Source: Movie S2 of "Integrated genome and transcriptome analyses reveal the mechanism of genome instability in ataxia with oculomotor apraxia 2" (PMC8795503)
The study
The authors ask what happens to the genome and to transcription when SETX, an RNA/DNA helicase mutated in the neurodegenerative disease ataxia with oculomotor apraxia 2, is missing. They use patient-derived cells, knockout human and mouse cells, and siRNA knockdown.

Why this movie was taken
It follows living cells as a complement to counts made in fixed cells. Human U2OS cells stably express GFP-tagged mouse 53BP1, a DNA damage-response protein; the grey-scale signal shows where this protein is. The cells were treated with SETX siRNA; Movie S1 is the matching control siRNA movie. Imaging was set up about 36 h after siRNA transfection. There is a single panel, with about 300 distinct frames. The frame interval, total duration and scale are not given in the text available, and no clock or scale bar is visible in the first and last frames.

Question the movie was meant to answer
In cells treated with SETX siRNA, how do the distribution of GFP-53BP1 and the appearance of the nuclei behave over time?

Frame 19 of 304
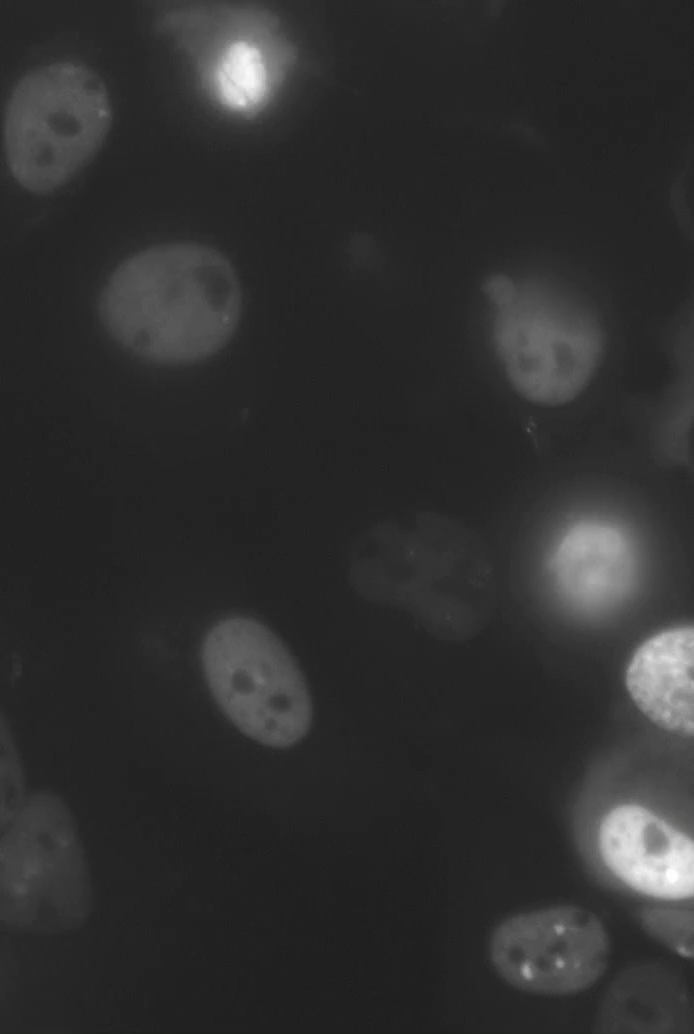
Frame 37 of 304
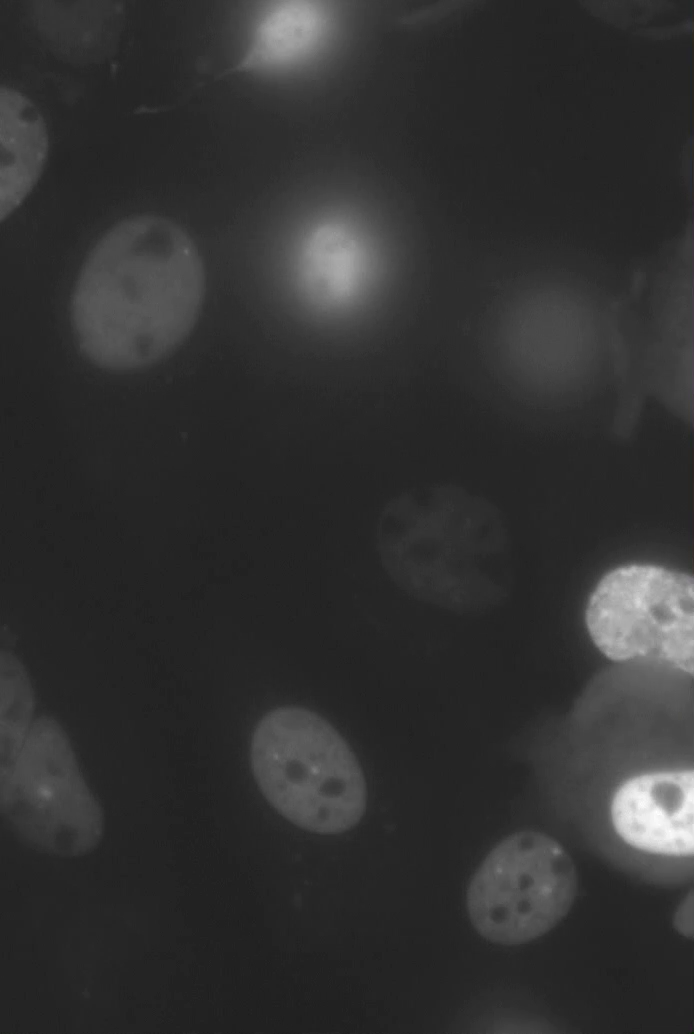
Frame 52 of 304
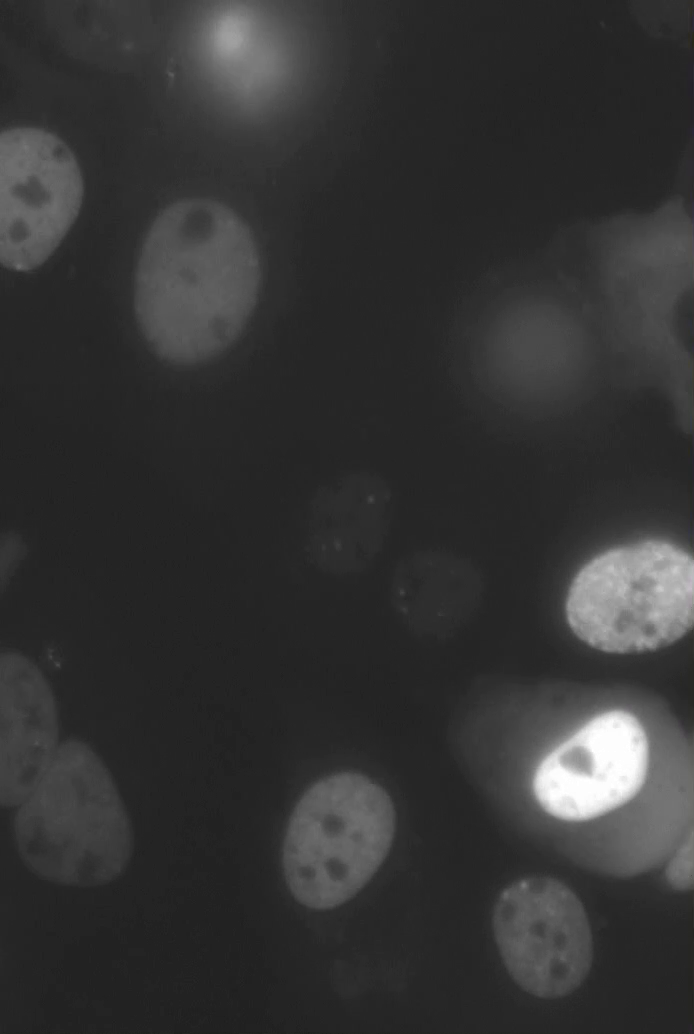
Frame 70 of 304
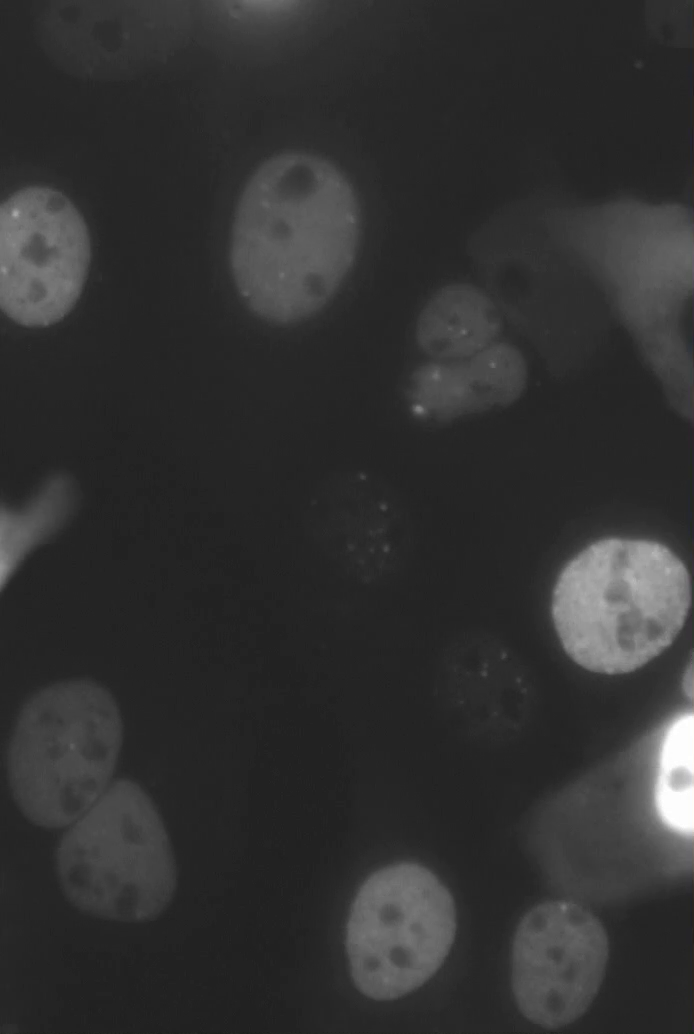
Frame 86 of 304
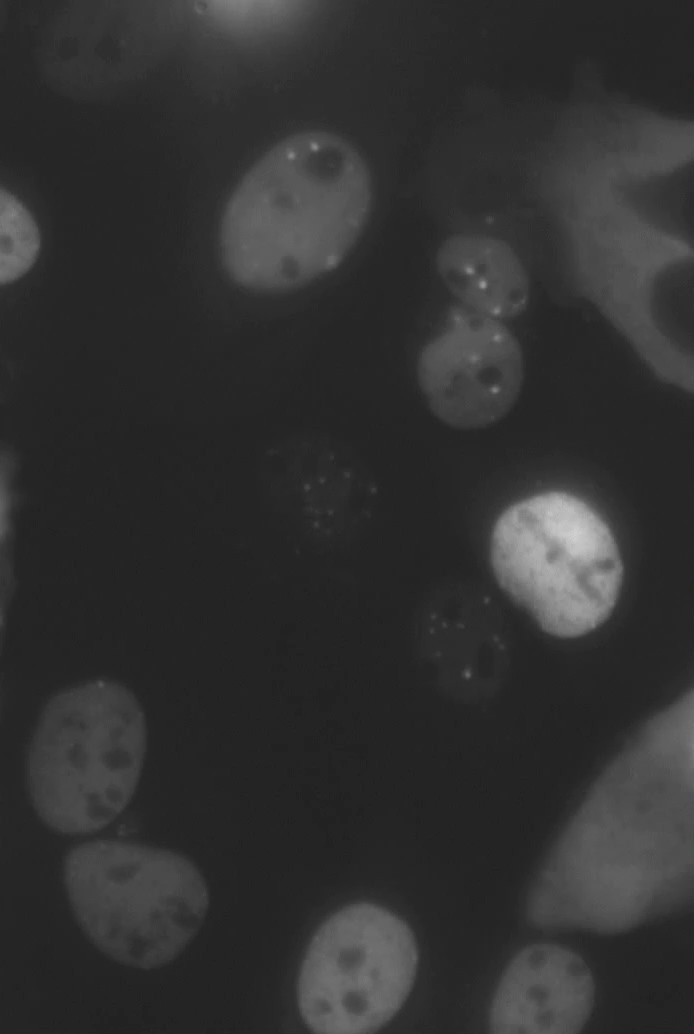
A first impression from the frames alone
A very long mitosis ends in an unequal cleavage and three nuclei. Frames: the cell stays rounded from about 28 to 59, against roughly three to ten frames for other completed divisions here. It then cleaves into a part with two ragged nuclei and a thin sheet with one tiny nucleus. The notes report no comparable delay in the control movie. Before mitosis the nucleus already carried a persistent knob. Inference: spindle checkpoint delay from a multipolar spindle, unresolved sister links (under-replicated or entangled DNA) or a pre-existing extra chromosome load. A single event cannot be assigned to SETX loss.

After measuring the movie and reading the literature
One very slow division ends in three nuclei
One cell in the senataxin-knockdown movie stayed rounded in division about six times longer than its neighbours, then pinched unevenly into a cell with two nuclei that did not divide again during the movie and a small one-nucleus cell that later broke up.

What cannot be tested comes first: there is no DNA, tubulin or centrosome marker, the cell is out of focus, and knockdown in it is unknown. Cause and mechanism are therefore inferred from one cell.

The observation itself holds. The budded nucleus at upper right loses its nuclear GFP between frames 27 and 28, and the cell becomes a uniform round disc until frame 58. It first pinches at 59, 31 frames later. It is the only long one of 6 completed divisions timed in this movie; the other five took 4-5 frames. None of 8 in the control movie was long: they took 3-7. The delay is not a timing artefact: another cell went through mitosis in 4 frames within the same window, and no duplicated frame falls there.

The exit is abnormal. At frame 60 two clear lobes and a faint third are visible; the third is a true rise in signal but lasts one frame. Then two irregular nuclei share a body, and the upper lobe spreads into a thin sheet with one small nucleus. That nucleus at first holds less GFP than its cytoplasm (ratio about 0.5), then fills by frames 94-104. A bright 53BP1 mass grows there, and the cell breaks up around frames 228-240. The paired nuclei, one with a micronucleus, remain together without dividing to the end.

The best explanation is a checkpoint delay in a cell with a multipolar spindle, with one failed furrow (about 0.55). Against it, the third lobe could be a bleb, and a delayed bipolar division with entangled DNA remains possible. Bad segregation alone does not bring the delay, since another division here shed several micronuclei in about 5 frames. The earlier bud is unlikely to be enough. Light damage is less likely, as a neighbour divided on time.

A link to SETX is not shown: 1 of 6 against 0 of 8 does not separate the conditions, and control daughters are also misshapen. Mild replication stress barely changes median mitotic timing. A second possible long mitosis (frame 288 on) ends in probable death without cleavage.

The paper cites the movies only for 53BP1 bodies and micronuclei; Figs. 1, 7 and S1 show no mitotic timing or multipolar division. The nearest paper opened, PMC2851613, reports longer mitoses under replication stress, tripolar divisions that usually leave multinucleated cells, and death of all 7 followed single-nucleus products. What is left as new is one filmed example under SETX siRNA, useful mainly as a prompt to time mitoses in SETX-depleted cells.

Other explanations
1. Bipolar mitosis delayed by entangled, under-replicated or damaged chromosomes, with cytokinesis failure: about 0.25. For: SETX loss leaves under-replicated DNA into mitosis (PMC9772326); daughters show 53BP1 foci. Against: SETX loss alone did not significantly raise bridges or laggards there; mild replication stress shifted median mitotic timing by no more than 3 min (PMC6687892); another division here gave an unequal pair and several micronuclei in about 5 frames.
2. Phototoxicity or stress: about 0.1. For: strong light prolongs mitosis (PMC10620154); several cells in this movie die, including cells floating past at 19-25. Against: a neighbour divides in 4 frames in the same window. Light dose is not known, so this is untested.
3. Mitotic slippage or nuclear fragmentation with membrane blebbing: about 0.07. Against: cleavage starts at 59, before nuclei reform at 61.
4. Artefact (frame interval, splice, rounded interphase cell): about 0.03. Against: clock check, no duplicate frames in the window, abrupt GFP dispersal followed by cleavage.
Upstream factor, compatible with several: chromosome or centrosome load from an earlier faulty division, since the nucleus was already budded. The bud alone is a weak cause of delay: misaligned micronucleus-derived chromatids did not lengthen mitosis in PMC6051344.

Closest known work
Nearest, opened in passages: PMC2851613, HeLa H2B-GFP in low hydroxyurea. Same: longer mitosis under replication stress, multipolar mitosis, incomplete cytokinesis giving multinucleated cells, small mononuclear products dying (7/7). Different: HeLa, hydroxyurea, DNA marker, many cells. Left as new: only that one such event was filmed in a SETX-siRNA cell with GFP-53BP1.
PMC6687892 (opened in passages): mild replication stress gives transient multipolar spindles, nearly all clustering before anaphase, with median timing changed by no more than 3 min, so it does not predict a 31-frame delay.
PMC9772326 (opened in passages): SETX depletion leaves under-replicated DNA into mitosis; SETX loss alone did not significantly raise bridges or laggards. No live timing or multipolarity in the passages read.
PMC6051344 (opened in passages): misaligned micronucleus-derived chromatids did not lengthen mitosis.
PMC10620154 (opened in passages): light-induced mitotic prolongation.
PMC2719800, PMC13325660 (search openings only, not opened): multipolar mitosis in cancer cells.

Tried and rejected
Frame-spacing or splice artefact: rejected. Third lobe as noise: rejected by its intensity rise in frame 60, but its identity as a spindle-pole product is untested. Micronucleated cell rounding at 253 as a repeat: not counted, because it shrinks and fragments without GFP dispersal, as a dying cell does. Cell entering mitosis at 288: suggestive only, it ends in shrinkage and the movie stops. Bright rounded cells from 19: dying or floating, no dispersal-to-cleavage sequence. Cytoplasmic-GFP cell at 157-161: brief rounding, cannot be timed by GFP dispersal. Absolute time: not given, not guessed. Automated tracking checked only the intensity drop; cleavage frames were read by eye.

